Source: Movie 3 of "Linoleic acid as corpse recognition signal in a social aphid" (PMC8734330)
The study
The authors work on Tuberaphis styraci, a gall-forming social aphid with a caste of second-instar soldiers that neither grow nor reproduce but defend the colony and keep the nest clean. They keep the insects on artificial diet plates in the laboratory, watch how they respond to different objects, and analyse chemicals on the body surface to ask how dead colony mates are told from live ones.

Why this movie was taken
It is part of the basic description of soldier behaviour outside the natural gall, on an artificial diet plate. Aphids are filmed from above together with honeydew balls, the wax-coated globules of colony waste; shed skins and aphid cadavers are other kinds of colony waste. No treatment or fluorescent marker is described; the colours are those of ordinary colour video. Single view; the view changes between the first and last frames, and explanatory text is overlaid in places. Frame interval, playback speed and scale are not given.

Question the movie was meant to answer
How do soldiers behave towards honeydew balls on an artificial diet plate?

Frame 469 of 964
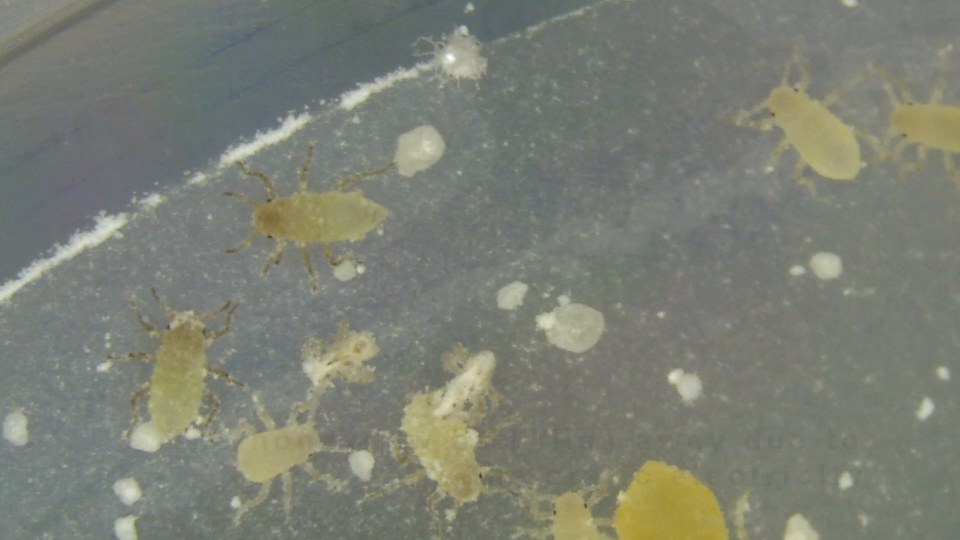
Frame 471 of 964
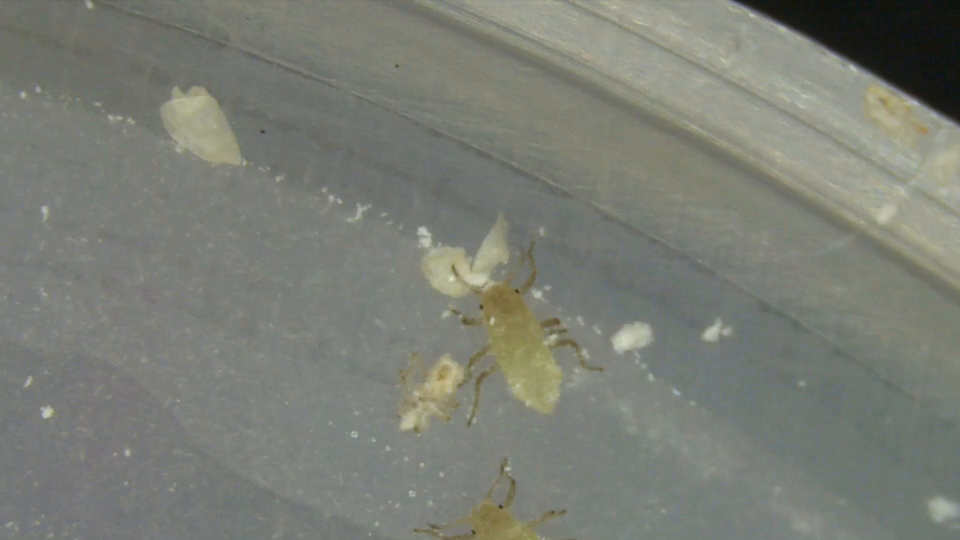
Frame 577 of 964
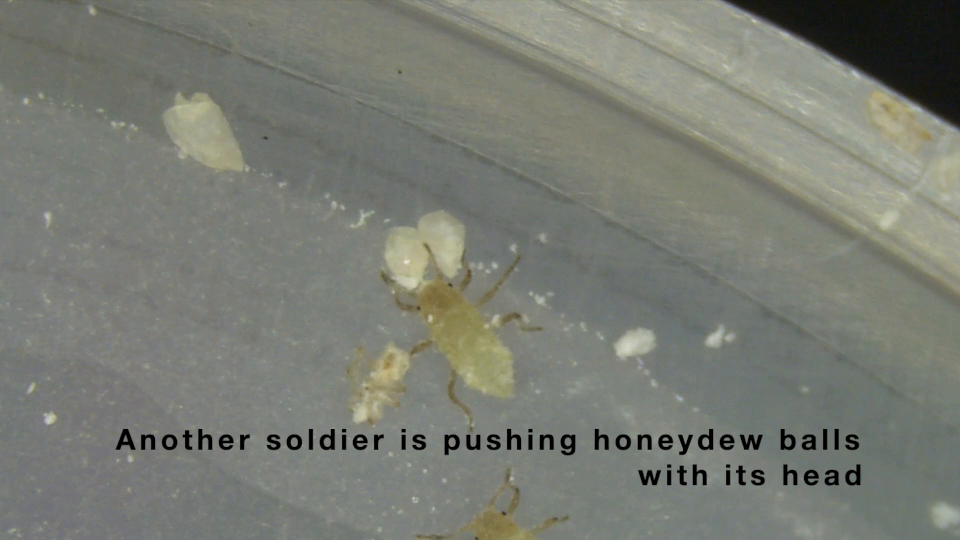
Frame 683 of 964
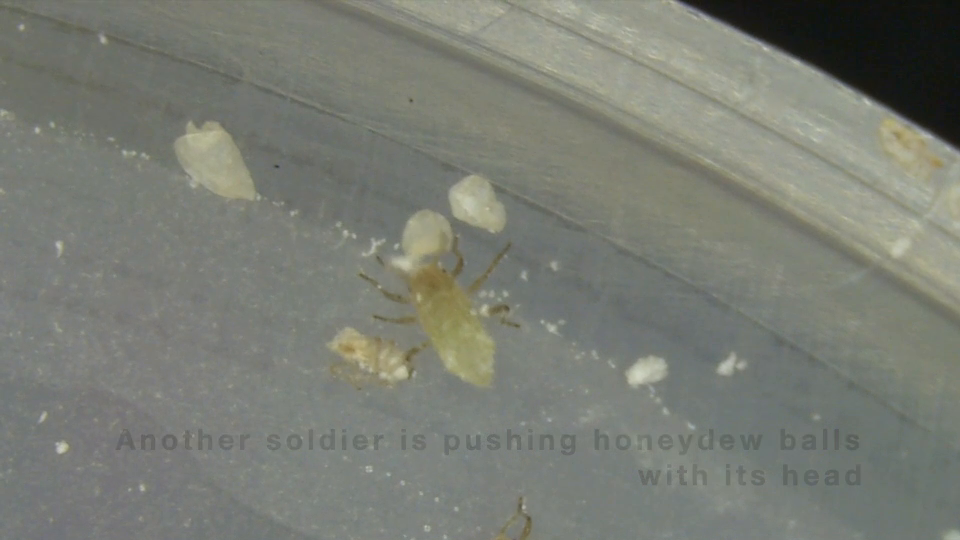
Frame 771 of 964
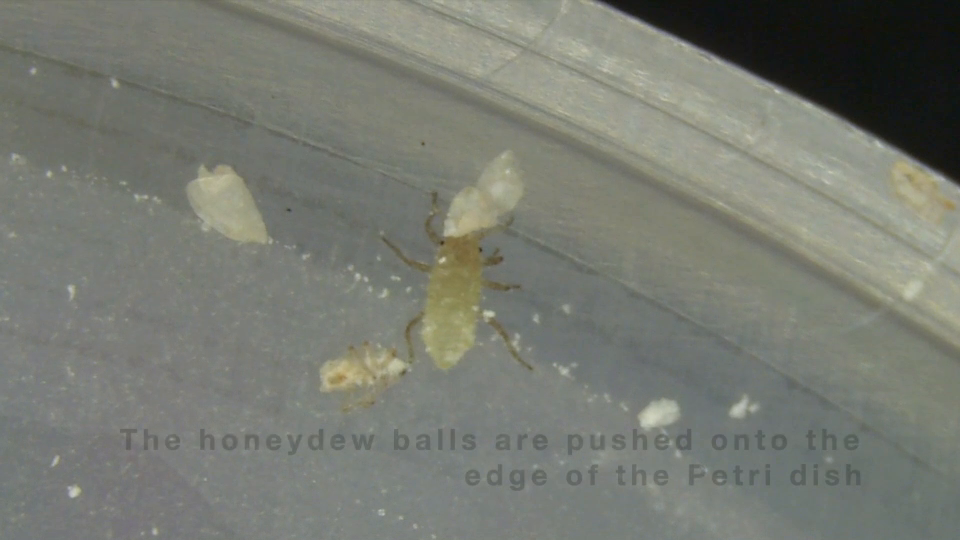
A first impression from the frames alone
Honeydew balls leave the soldier's load in sudden jumps much faster than its pushing, on four occasions. Seen: a ball at or just ahead of the head disappears or shifts by a large part of a body length within about two frames, while the head advances little or not at all. This happens with two soldiers. The caption attributes only the first case to static electricity. Inference: soldier work may be a slow loading phase that ends in a passive physical release (electrostatic repulsion or attraction, or elastic release of a tipped, sticky shell). If dry waxed waste is ejected this way, the wax coat would help waste leave the nest as well as prevent wetting. A foreleg unfolds with the last jump, so a fast active flick is not excluded for every event.

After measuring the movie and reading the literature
Waxy waste leaps away as aphid soldiers push
In one movie of two aphid soldiers on a laboratory plate, two of four suspected jumps of wax-coated waste clearly outran the soldier; the authors' caption blames static electricity for one, and the force was not tested for any.

What cannot be settled comes first: nobody measured charge, neutralised it, or filmed these jumps at high speed, so their cause is untested.

Soldiers of the gall aphid Tuberaphis styraci push wax-coated honeydew balls with the head. The first reader listed four sudden jumps and proposed slow pushing ended by passive release. A sudden shift is present in four of four, but only two clearly outrun the soldier, one for each of two soldiers in one movie.

In the first (427-429) the ball vanishes from the head within one two-frame step and no new ball appears in view; the body moves 2.2 px. Its path is unseen and a hind leg is moving at that time. In the third (791-793) the far ball crosses about 80 px, 0.6 body length, while the body moves 1.7 px and the front legs look alike. But fixed texture drifts twice as far as usual in that step, as it does about every 11 frames, so the step probably covers double time. The jump stays far larger than the soldier's own step, yet a brief leg stroke could be missed. In the second (593-595) the ball is already turning, the body takes a large step and a foreleg shifts: rolling is enough. In the fourth (949-951) a piece moves about 40 px with a foreleg blurred.

Sudden moves also occur away from the head. One loose wax tuft flies about 75 px as a hind leg retracts; a ball on that leg lurches three times with the leg; shed skins jerk. Cling and release of light waste, plus leg dragging, fits better than a special loading phase.

In the cadaver movie no comparable jump was seen and the load disappears at the rim, as gravity would give. The fourfold-speed gall movies cannot test the point.

The authors' overlay already names static electricity for the first jump; Figs 1 and 5 and the passages read add nothing on it. This plate type is stretched Parafilm in a plastic dish, where charging is expected, an inference. A review already credits wax with making waste easy to push, and another aphid's soldiers flick hardened honeydew. An older paper on aphid 'marbles' could not be opened.

Conclusion: real jumps, two clear; static release likeliest for the first, about even for the third, and mechanical or leg causes for the others. The main case is in the source; only a second uncaptioned ball jump and a tuft flight are added.

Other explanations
1) Mechanical release (sticky or wedged shell tips, rolls or springs off): above 60% for E2, likely in E4, about 25-30% for E1/E3. For: ball turns before 595; loads touch each other. Against: size of E3 move and E1's exit from view.
2) Active flick by foreleg or head: about 15% for E1/E3, 35% for E4. For: foreleg blurred at 951 and shifted by 595; doubled time step at E3 leaves room for an unseen stroke; flicking and kicking are described in other social aphids. Against: front legs look alike around E1 and E3.
3) Leg dragging of stuck waste: fits the hind-leg ball (155-161, 315-321, 405-411), not E1 or E3 at the head.
4) Air current or knock: about 5%; against: other loose balls stay still in E1.
5) Editing or frame dropping: a cut is unlikely (under 3%), as soldier and texture are continuous; but irregular cadence inflates the apparent speed of E3 up to about twofold, and blending explains the ghost at 429.
6) Gravity on a tilted or inverted plate: about 10%; not excludable from one view.

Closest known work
Nearest opened: PMC8734330 (source): same movie, its overlay gives the static explanation for E1. What is left as new: a descriptive note that E3 and a wax tuft also jump, uncaptioned.
PMC6664026 (opened by keyword): wax makes honeydew unsticky 'marbles' repelled by the gall wall, easy to push or roll; already says wax aids disposal, by non-wetting rather than charge.
PMC7806863 (opened by keyword): same species and plate type (Parafilm, plastic dish); pushing, gravity moves waste down the gall; no jumps in returned passages.
PMC12291866 (opened by keyword): Ceratovacuna lanigera soldiers flick hardened honeydew with frontal horns; kicking and rolling cited; active, other species.
PMC1691028 (Pike et al. 2002, How aphids lose their marbles): not in the open collection; unchecked near precedent.
PMC7616434, PMC11267234 (search abstracts only): static charge moves ticks and pollen across air gaps; same principle, other organisms.
PMC9975225 (search abstract only): sharpshooter droplet superpropulsion; active, liquid waste.

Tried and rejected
Ball segmentation merged balls with rim and background and lost E1, E3 and E4, so distances are grid readings. A cut was tested by registration and rejected, but the same numbers show an uneven cadence with a long step at E3, which I had not weighed in my first version. The jump detector on Movie 4 flagged many leg and cadaver motions and its printout was cut off, so its counts are unused. On Movies 1 and 2 it could not separate aphids, falls and jumps. Second-clip body steps include slight camera drift. The idea that jumps are special to head loads was rejected: tuft, hind-leg ball and shed skins also move suddenly.

